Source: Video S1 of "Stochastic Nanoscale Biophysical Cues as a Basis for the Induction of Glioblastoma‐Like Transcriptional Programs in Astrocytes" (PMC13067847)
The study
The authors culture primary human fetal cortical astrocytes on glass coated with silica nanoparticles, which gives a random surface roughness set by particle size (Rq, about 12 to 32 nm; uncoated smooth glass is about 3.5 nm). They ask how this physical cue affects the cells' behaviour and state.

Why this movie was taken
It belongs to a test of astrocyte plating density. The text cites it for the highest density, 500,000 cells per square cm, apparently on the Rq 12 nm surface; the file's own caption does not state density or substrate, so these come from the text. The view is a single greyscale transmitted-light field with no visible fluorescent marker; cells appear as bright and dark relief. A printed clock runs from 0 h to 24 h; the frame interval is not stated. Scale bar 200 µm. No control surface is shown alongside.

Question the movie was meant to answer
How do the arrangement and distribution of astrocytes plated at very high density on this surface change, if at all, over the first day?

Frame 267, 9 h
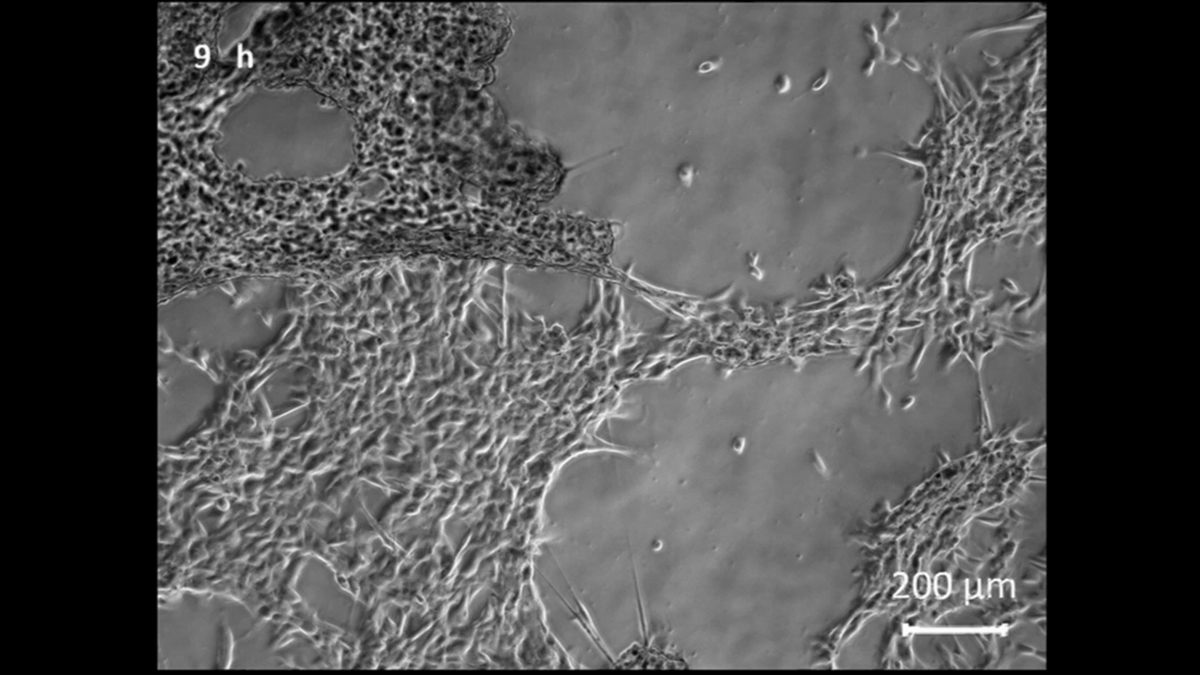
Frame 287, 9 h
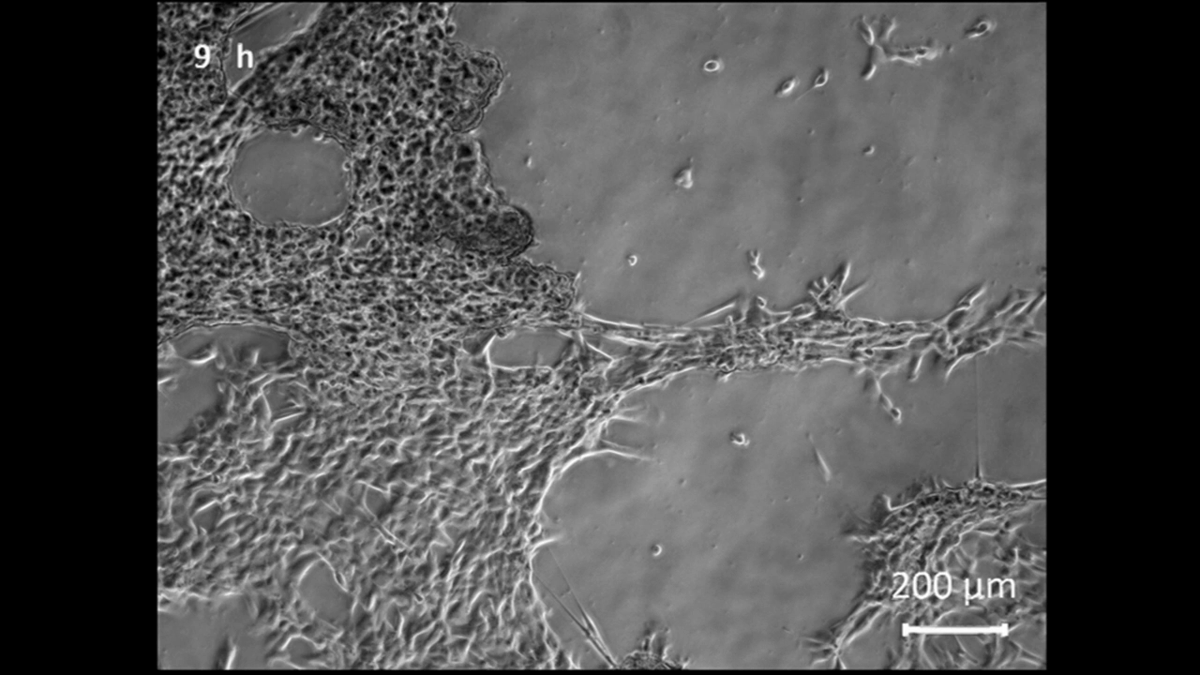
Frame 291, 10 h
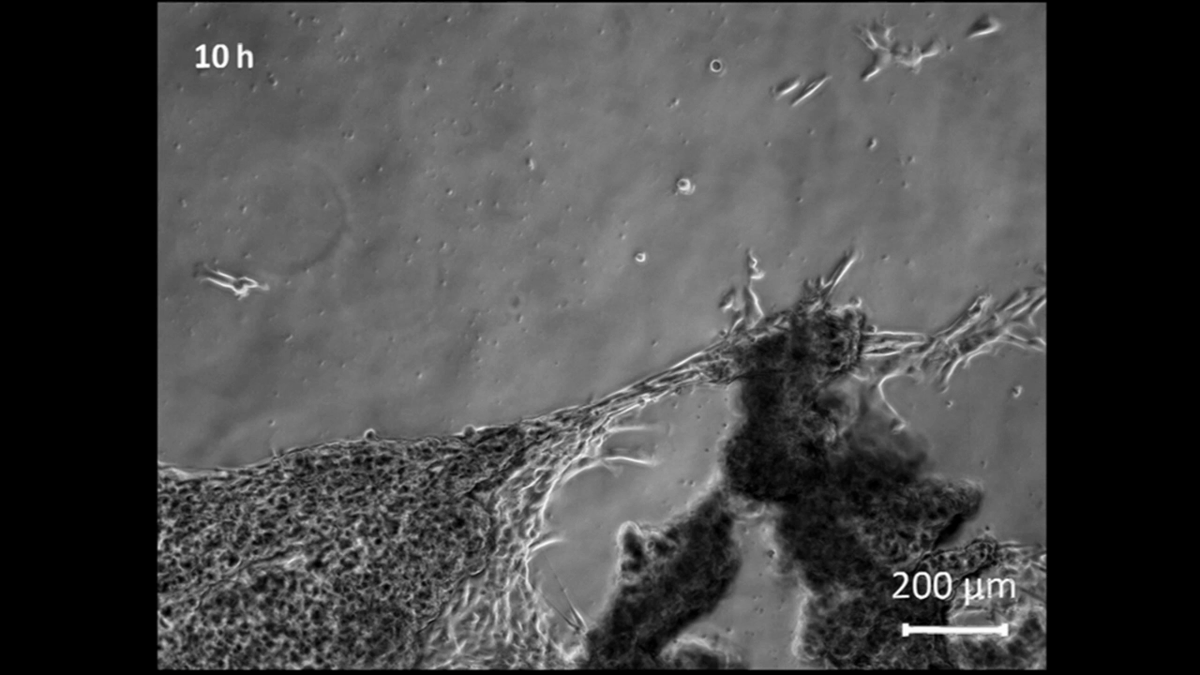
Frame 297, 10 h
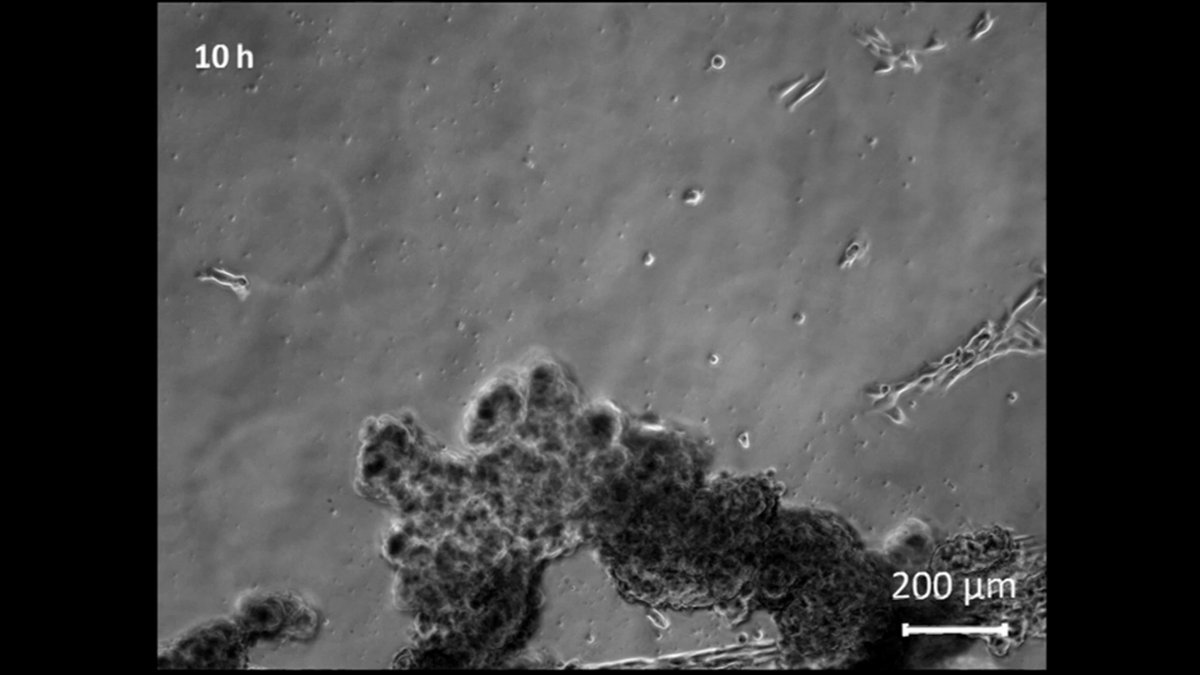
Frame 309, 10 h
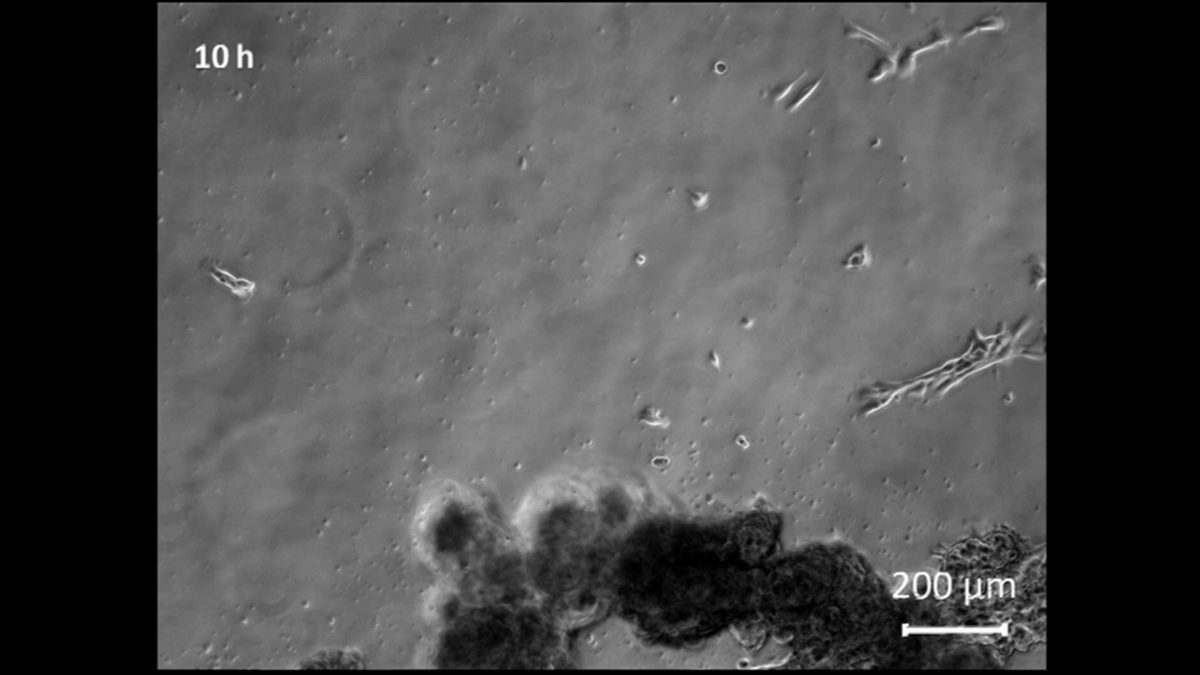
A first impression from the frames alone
Each sheet domain turns from spindle-textured to dark and granular before it leaves. The upper-left domain has normal elongated texture at 8 h, is granular at 9 h and is gone at 10 h. The lower-left layer keeps its texture through the 9 h views, is granular in the first 10 h view while its right rim and fibres stay in place, and is gone one view later. The lower-right patch has a compact granular rim by 9 h and persists for roughly 2 h before leaving. A shared intermediate with very different lifetimes suggests cells lose spread shape and round up, still joined, before the last attachments fail. The notes read the lower-left change mainly as the slab folding over, so in-place rounding is a live alternative that would put single-cell deadhesion before collective peeling.

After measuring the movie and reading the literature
Granular astrocyte slab is already loose when seen
In one crowded astrocyte layer tearing itself off the glass, the one large dark, granular piece that could be followed was already sliding while it looked that way, and about half of the bared area showed no granular stage at all, so the look is not a step every piece passes through before leaving.

What could not be tested comes first: there is no depth, no adhesion marker, no second field, and motion during the granular stage is measurable in only one of two large slabs. The order of rounding and release inside a 20-min gap is unseen.

Astrocytes plated very densely on nanorough glass form a layer that opens holes from about 5 h and tears free between 9 and 11 h. The first reader proposed that each piece turns dark and granular before leaving, perhaps rounding up in place before the sheet peels.

The texture change is real in two of three named places. The upper-left slab loses its elongated pattern between two views (coherence 0.48 to 0.27), stays granular one more view, and is gone. The lower-left layer changes between 285 and 293 (0.44 to 0.27) while its right rim stays still. The lower-right case is weak and soon hidden.

'Each' fails. The right-hand strip goes from spindle texture to bare glass in one step. Of 124 tiles that went bare, 49 to 66, depending on threshold, showed no granular stage in the three views before. The pattern depends on time: 34-43 of the 50 early tiles lacked it, but 47-55 of the 74 later ones had it. Granularity strongly preceded baring only at 285>293, 93% against 32%. So late departures do fit the first reader's sequence.

In-place rounding is not supported where it can be tested. While granular, the upper slab is sliding: its hole shifts 44 px (about 87 um) in one view, while cells on the glass beneath stay put. This rests on one hole; texture matching within the slab is near noise. Bare glass under both slabs is fully covered when they turn granular, against 4-24% per view beforehand for the large holes. The lower-left zone ends in a sharp scalloped edge beside unchanged cells. A freed flap, folded or recoiled, fits best. A brief rounding step before release remains possible, and why cells round is inferred, not seen. For granular rims I make no claim; motion there was undecided.

The other movie cannot test this. The paper's Supplementary Fig. S7 pictures the granular slab at '10 h' without comment; Figs 1-3 and S4 do not show it.

The nearest known result is PMC8069541: dense ligament cell sheets shrink and their cells round once released. PMC13274700 shows dense fibroblast layers peeling spontaneously and contracting. What is left as new is an untriggered astrocyte case in one field.

Verdict: observation partly confirmed, universality refuted, in-place rounding not supported, of modest interest.

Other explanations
1. Rounding in place before release (first reader's alternative). About 15% upper left, 25% lower left. For: change completes within one unseen interval in both; right rim static; graded boundary at 285; late tiles mostly granular first, 47-55 of 74. Against: slab slides while granular (1 of 1 testable), bare glass fully covered in 2 of 2 slabs, sharp scalloped edge. The data exclude 'in place' for the slab at 285, not a short rounding step before 273.

2. Lower-left layer itself released and recoiled rather than covered by a folded second layer. About 30%. For: covers its own holes, empties one view later. Against: the seam, and loss of the upper slab in the same step. Not separable without depth. It agrees with 'freed sheet', not with single-cell deadhesion.

3. Focus or display artefact. Below 5%. Debris and neighbouring spindle cells stay sharp in the same views; the brightness dip at frame 15 is outside this window.

4. Cell death. About 5%. Paper's viability counts on Rq12 are for other densities; not tested here.

5. Compaction of a retracting rim, for lower-middle and lower-right. About 65%. Rims are granular where the edge receded. Motion test there gave matches at noise level, 0.33-0.69 against null max 0.68: undecided.

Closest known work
NEAREST: PMC8069541 (opened). Ligament cell sheets at 5-8 x 10^5 per cm2 for 24 h shrink on release, and cells in detached sheets take a rounded 3D shape with smaller diameters than in the flat monolayer. Same: density, timescale, rounded cells in released sheet. Differs: triggered release, other cell type, no timed texture.

PMC13274700 (opened): dense fibroblast layers spontaneously peel from edges, shrink in both directions, corners may fold. Same: release then contraction. Differs: days of growth on PDMS, scalpel-started in the experiments.

PMC13067847 (source, read by keyword): pictures the state in Fig. S7.

PMC7174313 (abstract only): fibroblast sheet peels and self-folds when the gel degrades. PMC4046657 (abstract only): stem-cell spheroids on chitosan.

LEFT AS NEW: only the cell type and the unforced timing, in one field: an untriggered astrocyte sheet seen granular while sliding, with about half of the area bared without that state.

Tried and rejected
First field-wide granular mask was inflated at the borders; redone with reflected borders, stricter field and two thresholds. Patch matching against unrelated frames: null mean 0.41, 95th percentile 0.47, max 0.50 for 24-px patches; 0.50, 0.62, 0.68 for 16-px, so it does not by itself prove the slide. First hole measurement at 273 failed (background label) and was replaced by a list of holes. Motion of the lower-middle rim and lower-right knob: matches at noise level, undecided. Hole-coverage control: distinctive only for large holes; a nearby central region also rose to 43 and 39% at 263>285. Cells per area before and after were not counted: spindle cells cannot be separated. Early clusters of small round dark cells (frames 5-33) thin out by 53 without baring glass, but these are freshly plated cells. My earlier wording, that granular sheets in general are 'already loose', was wider than the evidence and is narrowed to the one slab.

